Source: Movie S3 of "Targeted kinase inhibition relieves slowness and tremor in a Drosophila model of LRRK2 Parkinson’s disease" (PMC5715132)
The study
The authors express forms of human LRRK2, including the Parkinson's mutation G2019S, in dopaminergic neurons of Drosophila. They test the proboscis extension response, a feeding reflex to sugar, and the effect of drugs on it.

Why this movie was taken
It is the Matlab analysis of Movie S1, the sample film of a wild-type fly (from the order in the text; the exact control cross is not given for this movie). The method is an adult male glued ventral side up to card, left 2-3 h, then given a droplet of 100 mM sucrose on the legs; only the first response is analysed. The camera on a stereomicroscope ran at 200 frames/s (5 ms per frame if none were dropped). In each frame the eye and the proboscis tip were marked and their separation measured. The colours are not explained: the red disc is probably the eye mark, the green arc probably the tip mark, and blue probably the camera image. Single panel; no clock or scale bar.

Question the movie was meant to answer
How does the distance between eye and proboscis tip change over time during one response in a control fly?

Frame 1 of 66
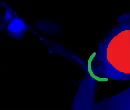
The fly is at rest, its proboscis folded against the head: the arc that marks the mouthparts sits just ahead of the disc that marks the compound eye, with only a narrow strip of head between them. A foreleg rises from below, bends right beside the mouthparts and sends its tibia and tarsus forward to a bright spot; the uncoloured film of this same response (Movie S1) makes it clearer. Because the tarsus already reaches that spot, it is probably a highlight on the sucrose droplet and the leg may already be wet, but the fluid itself is not visible, so contact is not proven.

In other Drosophila work, sugar on the tarsi excites gustatory neurons in the taste bristles, carrying receptors of the Gr5a/Gr64 family. Their signal ascends through the ventral nerve cord to the subesophageal zone, where interneurons recruit motor neurons. Proboscis muscles then lift the rostrum, extend the haustellum, and extend and spread the labella (PMC5315463). Dopaminergic neurons, including TH-VUM, tune how readily this happens, and hunger raises that drive; here the fly has gone only 2–3 h since mounting.

The widening and closing of the eye-to-tip distance will therefore report the motor output of the whole circuit, from taste to muscle. In this wild-type fly it sets the normal speed and extent against which flies expressing LRRK2 in dopaminergic neurons can be compared.

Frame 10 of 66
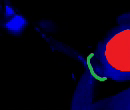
The fly's proboscis has not begun to extend: over nine frames (about 45 ms if none were dropped) the mouthparts stay folded, and the eye-to-tip distance changes no more than the marks wobble between neighbouring frames. The rostrum-lifting muscles have therefore produced no visible movement yet.

The foreleg moves first. Its knee and tibia rise slightly over about frames 3 to 8, then settle, while the head stays still. Meanwhile the bright spot at the tarsus shifts a little the same way and becomes larger and more angular. The droplet pressing on or wetting the tarsus could do this, and so could the leg flexing on its own, so the moment of sugar contact remains unknown.

If sugar has arrived, the quiet period would cover taste-neuron firing, the signal's ascent to the subesophageal zone and the build-up of motor drive to threshold, the stage that dopamine probably influences. Without a known contact time, the frames cannot give a latency.

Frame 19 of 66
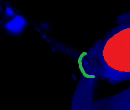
The proboscis has begun to extend. It creeps forward over the first six or so frames (about 30 ms if none were dropped), then moves faster in the last two or three. The tip mark is now clearly farther from the eye mark, and the strip of mouthpart tissue behind it has lengthened too, so the marks are following real movement. The eye mark also shifts slightly forward at the end, so either the head moves a little or the mark varies.

The underside of the tip advances more than its upper end, suggesting that the proboscis is pivoting out from beneath the head. In other Drosophila work, the motor neuron MN9 and the rostrum protractor muscle 9 drive this first swing. The gradual start followed by acceleration probably reflects motor neuron firing and muscle tension building up. I see no clear unfolding of the haustellum or opening of the labella.

The leg barely moves, so it gives no new clue to when sugar touched it.

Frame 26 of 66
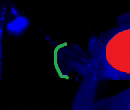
The proboscis is now swinging out in earnest: over seven frames (about 35 ms if none were dropped) the eye-to-tip distance roughly doubles, almost all of it from the tip. The tip gains ground throughout, with no pause or reversal, so motor drive is probably sustained. The eye mark slips back by a small amount and then stays nearly still, so its earlier forward shift was probably marking variation.

The tip travels forward and slightly down at first, then forward and up as its upper side advances. A narrower stalk emerges behind a broader end, with a dark gap opening beneath it. This fits rostrum rotation followed by haustellum unfolding at the second joint; in other Drosophila work, separate motor neurons drive these joints. The broader end, probably the labellum, could be turning into view or starting to open; I cannot separate its lobes.

The proboscis now heads out beside the foreleg, still short of the bright spot.

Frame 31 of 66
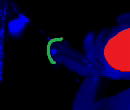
The fly is now turning its proboscis into line more than lengthening it. Eye-to-tip distance grows only about 10% in five frames (about 25 ms if none were dropped), far slower than the doubling before, and much of that comes in the last step. Meanwhile the tip moves farther toward the palp side of the head than it moves forward, so a single distance understates the motion.

The underside of the broad labellar end draws up and forward, so the haustellum and labellum are probably swinging into line with the rostrum. The tibia crosses in front of the proboscis and forms the dark stripe along it, so part of the straight shaft is leg. The narrowing end gives no sign that the labella have spread.

A finger-like maxillary palp at the base moves steadily forward. Because palps sit on the rostrum, rostrum rotation probably continues, with motor drive still on.

The labellar front gains little ground at first, while it lies beside the end of the tibia, and a strong glint grows there before moving forward with the tip. The slower reach could reflect a hand-over between joints, or a brief obstruction by the leg or fluid on it. Fluid contact and ingestion are not shown.

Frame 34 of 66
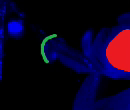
The fly is still extending its proboscis, now mainly at the far end. Eye-to-tip distance grows about 14% in three frames (about 15 ms if none were dropped), faster than just before but below the earlier doubling, so the slowdown was a brief lull. Roughly a quarter of this gain comes from the eye mark slipping back while the palp edges forward, so that part is probably marking variation.

The lull ends with an abrupt change around the tarsus. Within one frame the glint on the labellar front vanishes, the bright spot loses the part that lay along the tarsus, and the tarsus between them turns from a thin beaded line into a broader, dimmer strand. The head, palp and femur do not jump, so no gap in the recording explains it. A shared cause is likely: probably a fluid surface around the tarsus shifting, perhaps as the labellum met it, though a small slip of the leg could look similar.

The labellar end moves forward and up and looks more knob-like, set off from the shaft by a notch beneath. This fits haustellum extension, with the labellum tilting or starting to spread; I see no separate lobes. Because the fluid is not directly visible, the dark space before the bright spot does not exclude contact, and feeding remains unshown.

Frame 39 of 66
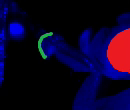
The fly's proboscis is nearing full reach: eye-to-tip distance grows only about 6% in five frames (about 25 ms if none were dropped), with one small reversal no larger than marking wobble. The labellar end lifts over the first two frames, its underside more than its top, then nearly stops. This fits the haustellum or labellum finishing its turn into line with the shaft.

The palp keeps edging forward, more than half as far as the tip but slower than before, while the head stays put and the eye mark does not follow. Rostrum rotation therefore probably supplies part of the remaining gain. Slowing at both levels suggests that muscle pull is coming into balance with joint stiffness while motor drive holds; waning drive would look similar at this stage.

The labella show no clear spreading. By the last frame the bright spot, the textured body beyond it and the knee of the foreleg have all started to shift toward the head. The textured body is probably the object carrying the droplet, being moved in against the leg. No fluid contact can be made out, so feeding is still unshown.

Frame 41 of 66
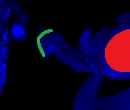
The fly's proboscis has reached a plateau: its reach holds over two frames (about 10 ms if none were dropped). Eye-to-tip distance stays flat or falls by about 1%, but the eye mark moves forward while the head does not, so any apparent shortening is marking variation rather than retraction. The nearly still palp suggests that rostrum rotation has paused, with the muscles probably holding against joint stiffness.

The labellar end still changes. In the last frame the tip mark lifts, its upper margin more than its underside, and a glint strengthens on the labellar front. That could be labellar tilt, the first spreading of the lobes or a wetter surface; one frame of a hand-sized mark cannot decide.

The bright spot, the textured body beyond it and the foreleg's knee keep drifting toward the head across both frames, so that movement is real. Because all three move together, the droplet's carrier is probably pushing the leg in, although the fly could be flexing the leg itself. Contact with the labellum cannot be made out, so feeding is still unshown.

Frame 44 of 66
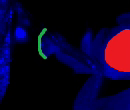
The fly's proboscis eases back slightly from full reach, but the fly may not be withdrawing it. Over three frames (about 15 ms if none were dropped), the palp, the haustellum's lower edge and the notch behind the labellum all shift toward the head, by only a few percent of the eye-to-tip span. The head outline stays put, so this is real proboscis movement.

The foreleg lies across the proboscis, and its knee glints, the bright spot and the textured body beyond it move toward the head over the same frames. The leg or the droplet's carrier may therefore be pressing a compliant proboscis back. Waning protractor drive, retractor muscles or simple settling at full reach could look the same.

Eye-to-tip distance falls by only about 2%, within marking wobble, because the labellar front holds better than the tissue behind it. The tip mark also becomes taller over the last two frames. Labellar spreading could explain both, but I see no separate lobes.

A bright glint stays on the labellar front, still separated from the bright spot by a dark gap. Feeding is unshown.

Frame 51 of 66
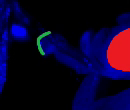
The fly holds its proboscis out near full reach, and the labellum now probably touches the droplet or comes very near it. Over seven frames (about 35 ms if none were dropped) the bright spot comes closest and grows a tail toward the glint on the labellar front. A faint bridge joins them around frames 48 and 49, then breaks, and a dark gap is back by the last frame. A fluid meniscus would make such a bridge, but overlap in the line of sight could too, and no ingestion is visible.

The palp stays eased back until about frame 47, then moves forward again. The foreleg, the bright spot and the textured body beyond it reach their closest point to the head at about the same time and also turn back. The proboscis may therefore be yielding to the leg or droplet carrier and springing out again, with protractor drive sustained; an active renewed push would look similar.

The tip mark holds within about 2%, and most of the apparent 4–5% rise in eye-to-tip distance comes from a varying eye mark. The tip mark becomes shorter again, weakening the case for labellar spreading.

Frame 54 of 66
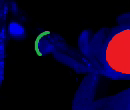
The fly is still pushing its proboscis out slightly at full reach, with no sign of withdrawal over these three frames (about 15 ms if none were dropped). The palp moves forward in every frame, and the notch behind the labellum follows. The head stays put and the foreleg moves only about half as far, so this small advance is probably real proboscis movement, although release from the retreating leg may contribute.

Because base and notch advance by similar amounts, the rostrum is probably carrying an already extended haustellum forward, with protractor drive sustained or briefly raised. Eye-to-tip distance rises only about 2%, within marking wobble. The tip mark becomes rounder, but no separate labellar lobes appear.

The bright spot and the textured body beyond it retreat from the head and slow. A clear dark gap separates the spot from the labellar front, so any touch has ended, and feeding is still unshown.

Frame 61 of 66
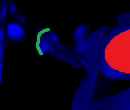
The fly is rotating its rostrum farther outward while the labellum changes shape. The palp moves forward and up in every frame for seven frames (about 35 ms if none were dropped), the largest base movement since the plateau began, and the rostrum cone between palp and eye widens. The head and the bright spot stay nearly still and the foreleg moves much less, so this is probably active protractor drive rather than a body shift or a push from the leg.

The notch behind the labellum advances until about frame 58, then eases back. The labellum shortens from notch to front, loses its front glint and becomes a narrower, brighter paddle, while a second bright patch stands out on the other side of the tarsus. This is the best evidence so far for labellar spreading, which in other Drosophila work is the last step before feeding (PMC5315463). Tilt or rotation of the labellum behind the leg could look similar, so the two patches cannot be named as separate lobes.

Eye-to-tip distance rises by about 2% to frame 57, then falls by about 3%, so this measure misses nearly all of the reshaping. A dark gap to the bright spot remains, so feeding is still unshown.

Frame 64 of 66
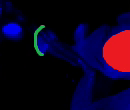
The fly keeps its proboscis fully out, and the remaining movement is mostly at the labellum. The palp lifts a little more, then stops, as if rostrum rotation has paused with the muscles holding. The foreleg across the shaft, with the glints at its knee, moves forward, so those glints say nothing about the proboscis.

In the last frame (about 5 ms if none were dropped) the labellar front advances slightly. The tip mark, slightly shorter over the two previous frames, becomes nearly a quarter taller. This fits the lobes spreading, but the dim tissue does not clearly fill the taller mark and I cannot separate two lobes, so it remains probable at best. Eye-to-tip distance is nearly unchanged because the eye mark steps forward equally while the head outline stays put.

The textured body retreats out of view, and the bright spot and leg move away from the head with it. The droplet is therefore probably being withdrawn, or the leg is extending. A dark gap to the labellar front persists, so feeding is unshown.

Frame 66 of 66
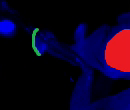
The fly ends the movie with its proboscis still out, and its far end edges forward. Over two frames (about 10 ms if none were dropped), the labellum and the notch behind it move outward while the palp and head outline stay still, so the rostrum is not driving this. The foreleg, whose tarsus lies across the labellum, moves forward about as far. The haustellum may be straightening slightly, or the departing leg may be drawing the labellum along. Eye-to-tip distance rises about 6%, but roughly half comes from the eye mark moving back.

The tip mark loses about a tenth of its height, undoing much of its last increase, so my latest support for labellar spreading was probably marking variation.

The bright spot moves farther away along the line of the tarsus. Whether the tarsus touches the labellum or only crosses in front of it is unresolved, and feeding is unshown.

Overall, this fly takes roughly 150 ms from first creep to plateau, with most of the travel in about 85 ms, then holds near full reach for about 125 ms, probably under sustained motor drive. Retraction is not recorded.

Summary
In other Drosophila work, sugar taste on the legs excites sweet-sensing neurons, subesophageal circuits integrate this signal with hunger and dopamine, and separate motor neurons drive each proboscis joint (PMC5315463, PMC7316511). This movie shows only the motor output. A foreleg lies across the mouthparts and reaches a bright spot, probably a highlight on the droplet. If no frames were dropped, the fly keeps its proboscis folded for about 50 ms (frames 1 to about 11), creeps for about 30 ms, then accelerates. By frame 26 (125 ms) it has covered roughly 60% of its travel, probably by rostrum rotation with haustellum unfolding under way. Reach slows around frames 27–29 as the labellum turns into line, picks up at frames 30–32, and reaches a plateau around frame 41 (200 ms). The fly then holds the proboscis out until frame 66 (325 ms), easing back slightly and re-advancing, with clear further rostrum protraction at frames 54–61. A faint bridge between bright spot and labellum at frames 48–49 suggests brief fluid contact. Labellar spreading was suggested but not resolved. Ingestion and retraction are not shown, and the time of sugar contact is unknown.

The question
The movie answers partly. Eye-to-tip distance rises and holds: flat to about frame 11, fastest around frames 18–22, slower around frames 27–29, faster again at frames 30–32, then near plateau from frame 41. Measured between the centres of the two marks, it grows about 2.5-fold from rest to hold. The rise takes roughly 150 ms, with 10–90% of it in about 85 ms, and the recorded hold lasts about 125 ms. I saw no repeated oscillation above marking variation. In the companion analysis (Movie S4; genotype not given here), the same measure shows a longer, interrupted rise with partial reversals of about 10%. Sugar latency, retraction and full duration are missing, and one fly cannot define the control range.

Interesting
1. Reach slows around frames 27–29 and resumes within one or two frames, and at frame 32 the labellar glint, the bright spot and the tarsus all change appearance together. The fly could be handing over from rostrum to haustellum muscles, or the labellum could have met the leg or fluid on it. Confidence is moderate for the change and low for the cause. Tracking each joint with a dyed droplet, and repeating with optogenetic activation without a droplet, would separate these.

2. The rostrum protracts further at frames 54–61 while the labellum reshapes, although eye-to-tip distance barely grows. Rostrum drive probably continues late in the response, hidden from a single distance. Confidence is moderate, because the head and bright spot stay nearly still and the leg moves much less. Tracking palp, joints and a fixed head point, with rostrum motor neurons silenced late in the response, would test this.

3. The foreleg, the bright spot and a textured body, probably the droplet's carrier, approach the head until about frames 45–47, then retreat, and the proboscis eases back and re-advances with them. The droplet carrier may push leg and proboscis, or the fly may coordinate the two. Confidence is moderate for the shared movement and low for the cause. A wider view with optogenetic activation of sweet-sensing neurons, without a droplet, would distinguish these.

